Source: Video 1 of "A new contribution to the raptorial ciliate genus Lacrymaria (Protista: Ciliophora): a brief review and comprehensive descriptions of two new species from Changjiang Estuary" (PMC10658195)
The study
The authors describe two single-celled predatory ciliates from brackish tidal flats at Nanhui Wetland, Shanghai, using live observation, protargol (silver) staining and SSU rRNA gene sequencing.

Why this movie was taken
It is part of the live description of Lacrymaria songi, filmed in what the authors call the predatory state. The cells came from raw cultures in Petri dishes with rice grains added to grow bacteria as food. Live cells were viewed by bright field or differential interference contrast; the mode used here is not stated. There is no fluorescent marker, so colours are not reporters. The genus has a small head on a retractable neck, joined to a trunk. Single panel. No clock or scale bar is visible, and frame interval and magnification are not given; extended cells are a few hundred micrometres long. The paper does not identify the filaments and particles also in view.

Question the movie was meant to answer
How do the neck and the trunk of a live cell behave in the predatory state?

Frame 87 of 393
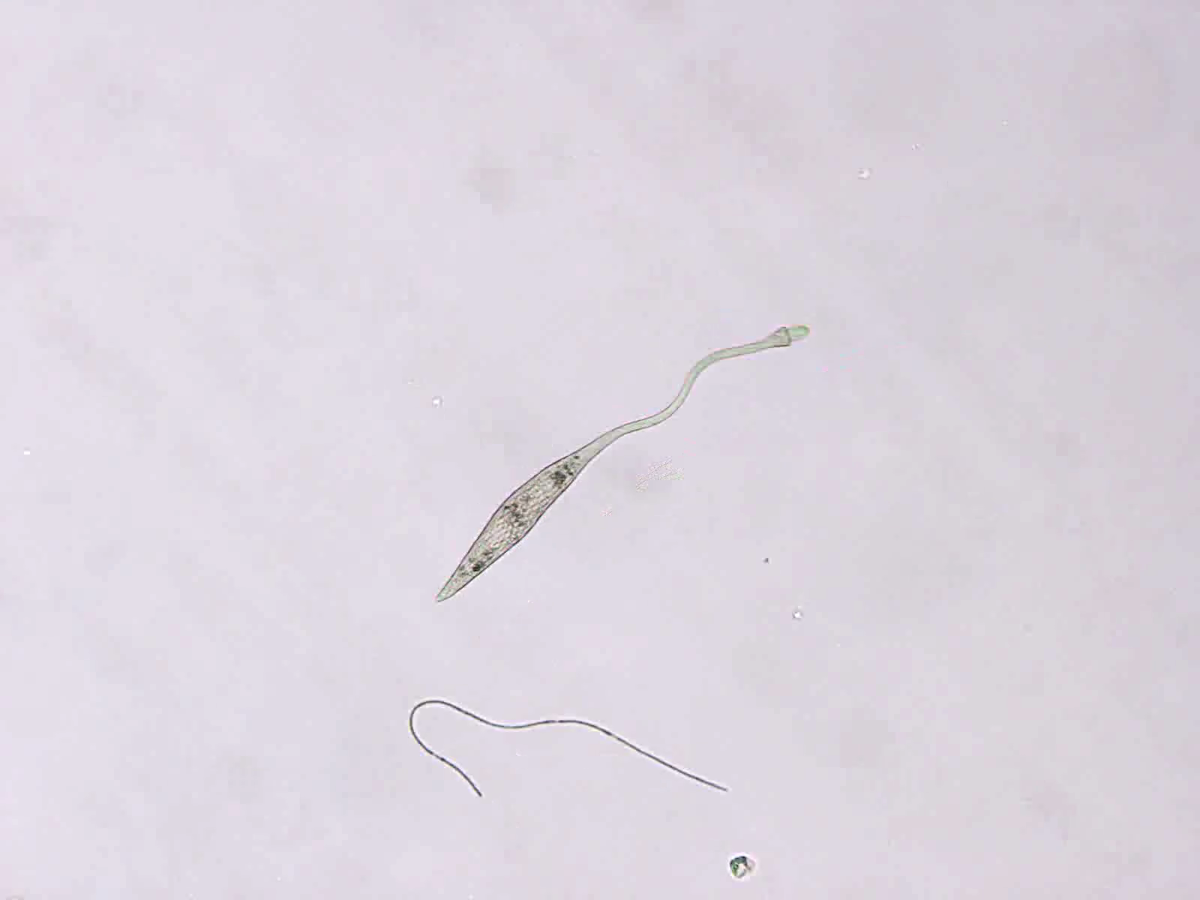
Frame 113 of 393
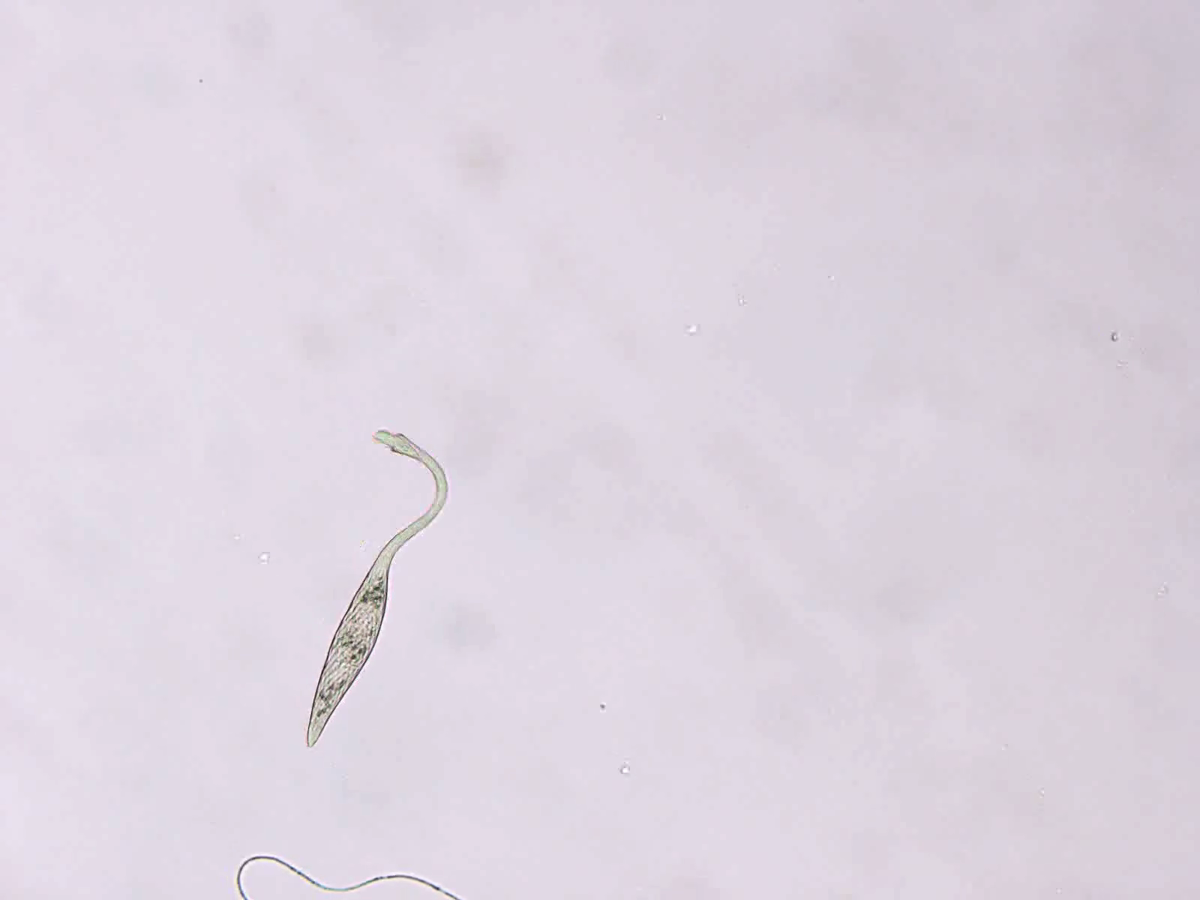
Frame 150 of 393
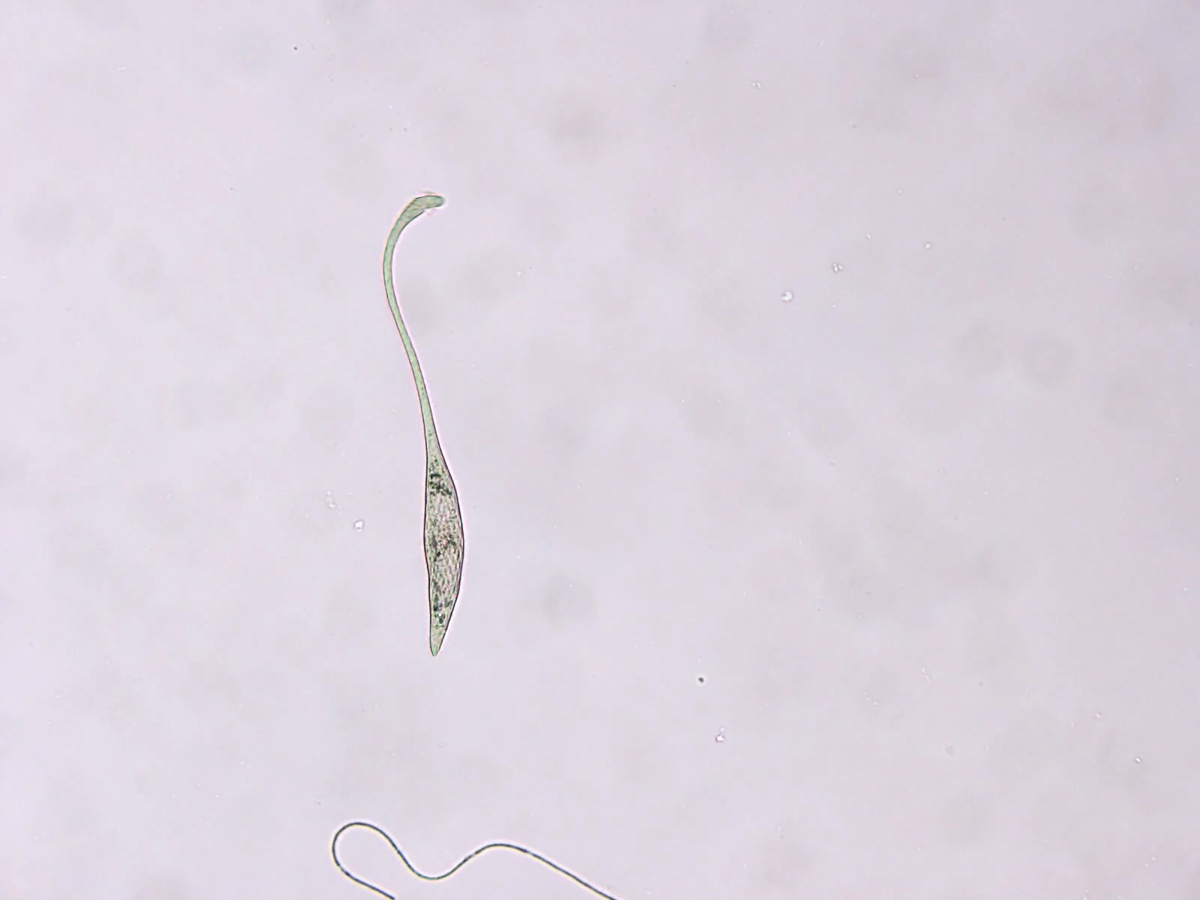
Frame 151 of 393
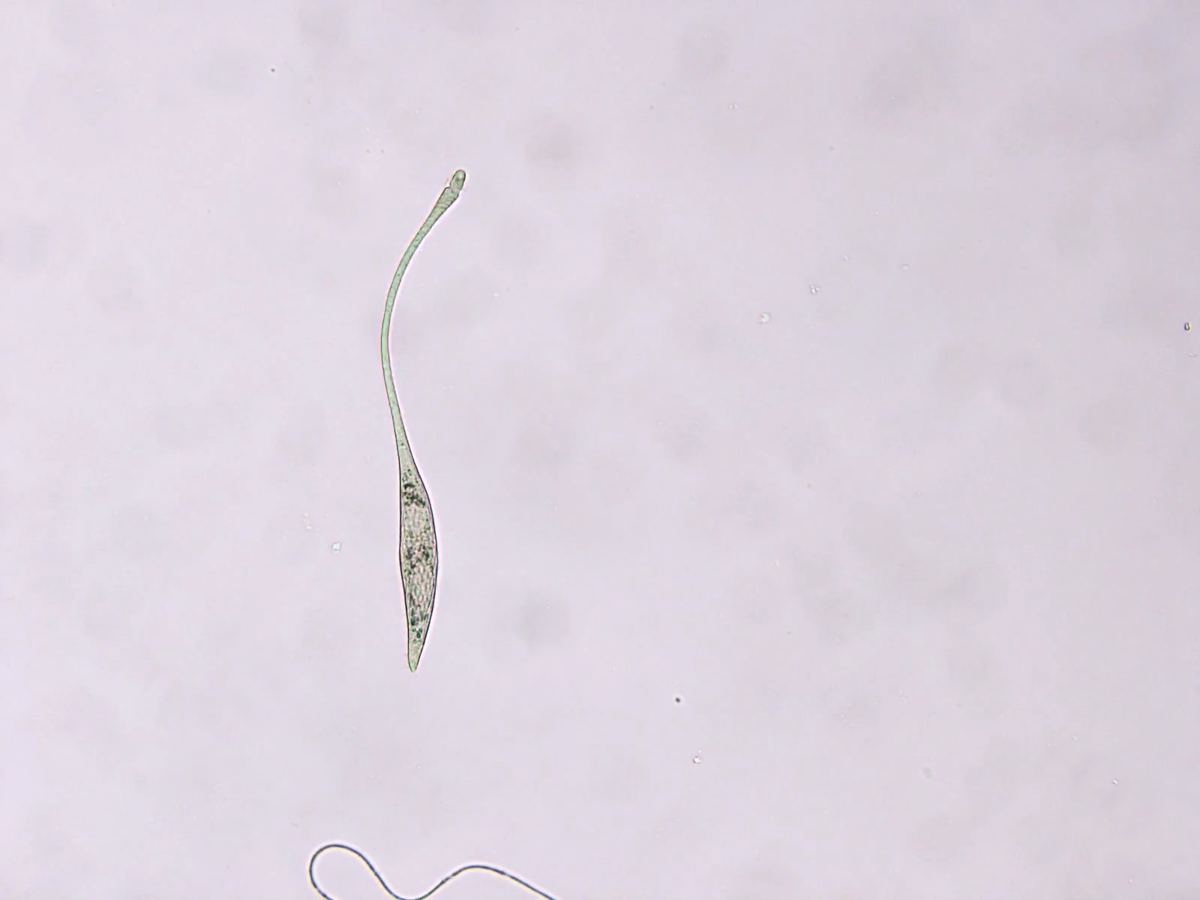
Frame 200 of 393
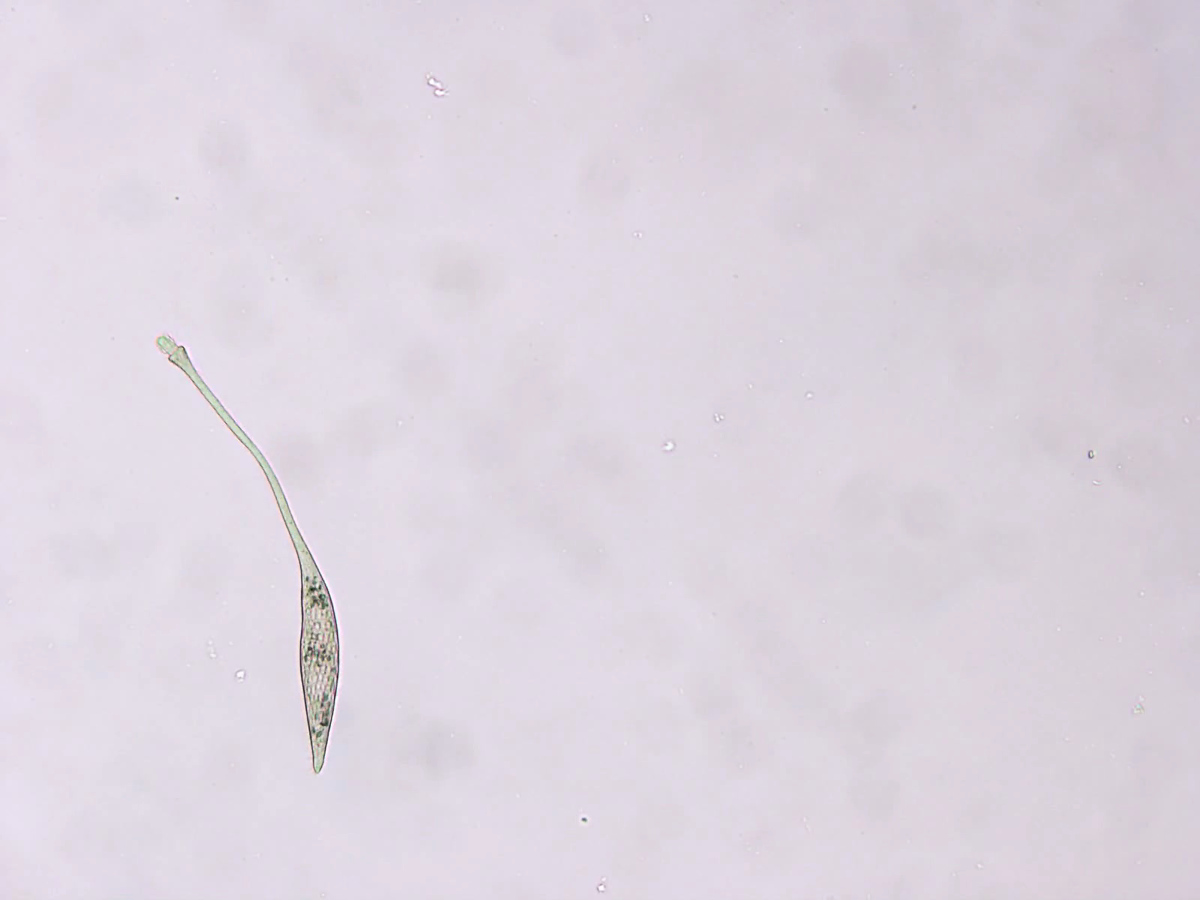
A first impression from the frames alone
The nearby filament seems to buckle itself: its far end draws in while one bend stays fixed and the middle loop deepens. Seen: around frames 63-101 the far end lies close to the round body. By frames 269-303 it has drawn back along its own line. The first bend keeps nearly the same offset from the bright particle (87, 101, 146, 258, 269) and from the round body (87, 298). Meanwhile the shallow trough becomes a deep U, already deeper at 146, and the free arm beyond the first bend also looks shorter at 281 than at 87. Inference: length is fed into the middle from one or both ends, as in active gliding against a stuck point. Drift should move the whole filament, and passive bending needs an outside push, which is not seen. Known: many filamentous cyanobacteria glide and can buckle when blocked; identity here is unknown. Part of the change happened while the middle was out of the field, so contact or flow then is not excluded. It also makes this end a poor position reference.

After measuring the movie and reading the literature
A bystander filament folds, then springs open
One thin thread lying near a hunting ciliate fed both of its arms into its own middle until it folded into a deep U, and its free tip then suddenly swung open; what drove it was not tested.

What cannot be shown comes first. Nothing here tests what drives the filament: there is no force measurement, no identification and no ciliate-free control. The second filament stays rigid over frames 7-55, but the first bend of the filament in question is also steady over frames 12-37, so that comparison says nothing. The case is 1 of 2 filaments in one movie.

The shape change itself is clear. The traced length is conserved (447 ± 3 then 443 ± 7 px) and bright cross-marks keep their places along it (correlation 0.87), so this is not tilt or another filament. Relative to the round body, the far end backs up about 44 px along its own line, the free end moves about 70 px and the trough drops 60 px, while the first bend shifts about 7 px and the shoulder about 20 px. About 50 px from each arm enters the middle. The first reader's observation holds, though both arms feed in, so a single stuck point is too simple.

Deepening is progressive in view: 11 to 19, 26 to 38 and 73 to 84 px in three windows, with a positive mean in 17 of 19 six-frame blocks. The largest step, 38 to 73 px, is partly hidden. Then in one event the free arm swings from 86° to 120° between frames 295 and 296 and reaches 134° by 299, while trough, far end and round body barely move. That looks like a stuck tip letting go; a codec effect on its abruptness is not fully excluded.

Is the ciliate responsible? In the traced windows before release it stays at least 38, 109 and 25 px away. Deepening does not follow its reach in two windows; in frames 122-150 there is a nominal correlation (rho -0.40, p 0.03), one of two hits in nine uncorrected tests with noisy steps. It reaches the lower image edge in 16 of 101 hidden frames, and its head overlaps the first bend in projection near frame 38. Contact is therefore unseen in the measured windows but not excluded overall. I put active self-compression at 0.65; gliding and adhesion are inference.

The source paper does not mention the filament in the passages, the two L. songi figures or the supplement. The nearest opened paper describes mid-filament buckling with independent ends in Fluctiforma; obstacle-driven self-buckling and microtubule bending at transient pins are also known. What remains is one example of two-sided feeding without a visible obstacle, followed by a tip release.

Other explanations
1. Tilt or focus change. Against: length and mark spacing conserved. For: the trough goes out of focus late. About 0.02.

2. Stage motion or drift. Against: ends converge while bend 1 stays put relative to the round body and, over 123-143, to a ring particle. For: dot and ring change their mutual offset by eye between frames 146 and 247, so some flow or particle motion exists. About 0.03.

3. Contact or flow from the ciliate. For: head overlaps bend 1 in projection near frame 38; ciliate at the lower edge in 16 of 101 hidden frames, and only 25 px away at 253; a nominal correlation with reach in 122-150. Against: deepening continues with the ciliate at least 109 px away (122-150); no correlation with reach in the other two windows. The second filament's rigidity does not count against it, because the main filament was also steady then. About 0.2.

4. Passive return of a pre-curved filament to its rest shape while stuck at bends. For: the spring looks elastic. Against: most of the change adds bend (trough turn about -30° to -150°). About 0.12.

5. Codec artefact for the spring at 296. Against: opening continues over several frames (free-arm patch residual 10.0, 5.7, 6.0, 3.7). For: the free-arm patch is not an exact copy before the jump but its residual (2.1-2.8 in 291-295) resembles elsewhere, so this does not settle it; the stream was not inspected. About 0.1 for the abruptness, near 0 for the folding.

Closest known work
Nearest: PMC12286601 (passages opened), Fluctiforma draycotensis. Same: long filaments buckle mid-length while the ends move independently. Differs: identified motile filaments, plectonemes, 61 cases mostly above 400 µm; here 1 unidentified bystander, no twisting, no calibrated length.

PMC11178357 (passages opened): Oscillatoria lutea and Kamptonema animale self-buckle on a built obstacle. Differs: no obstacle is visible here.

PMC12956854 (passages opened): Lyngbya lagerheimii, friction change can buckle a filament transiently. Differs: interface-driven.

PMC4790857 (passages opened): microtubule segments pushed to transient pinning points bend, and relax on release. Same geometry; different filament and scale.

PMC12056559 (abstract only): simulated pinned filaments.

Left as new: at most one example of two-sided feeding without a visible obstacle, followed by a tip release.

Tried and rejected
Early tracing cut corners at bends and lost the free end at frame 298; replaced by dark-ridge tracing. Thickness segmentation failed to separate the filament. Two scripts errored and were rerun. Trough tracking is unreliable near frames 114-120 and after about 150 (field edge). Control-filament frames after 1 are cropped at the edge; the early main-filament trace is also partial, so only its first-bend turn is used, its trough turn being truncated. The second filament was dropped as evidence. Ciliate size measurement was inflated by halo, so no micrometre size or speed is claimed. Searches for tip recoil and opposed thrust gave no direct match.

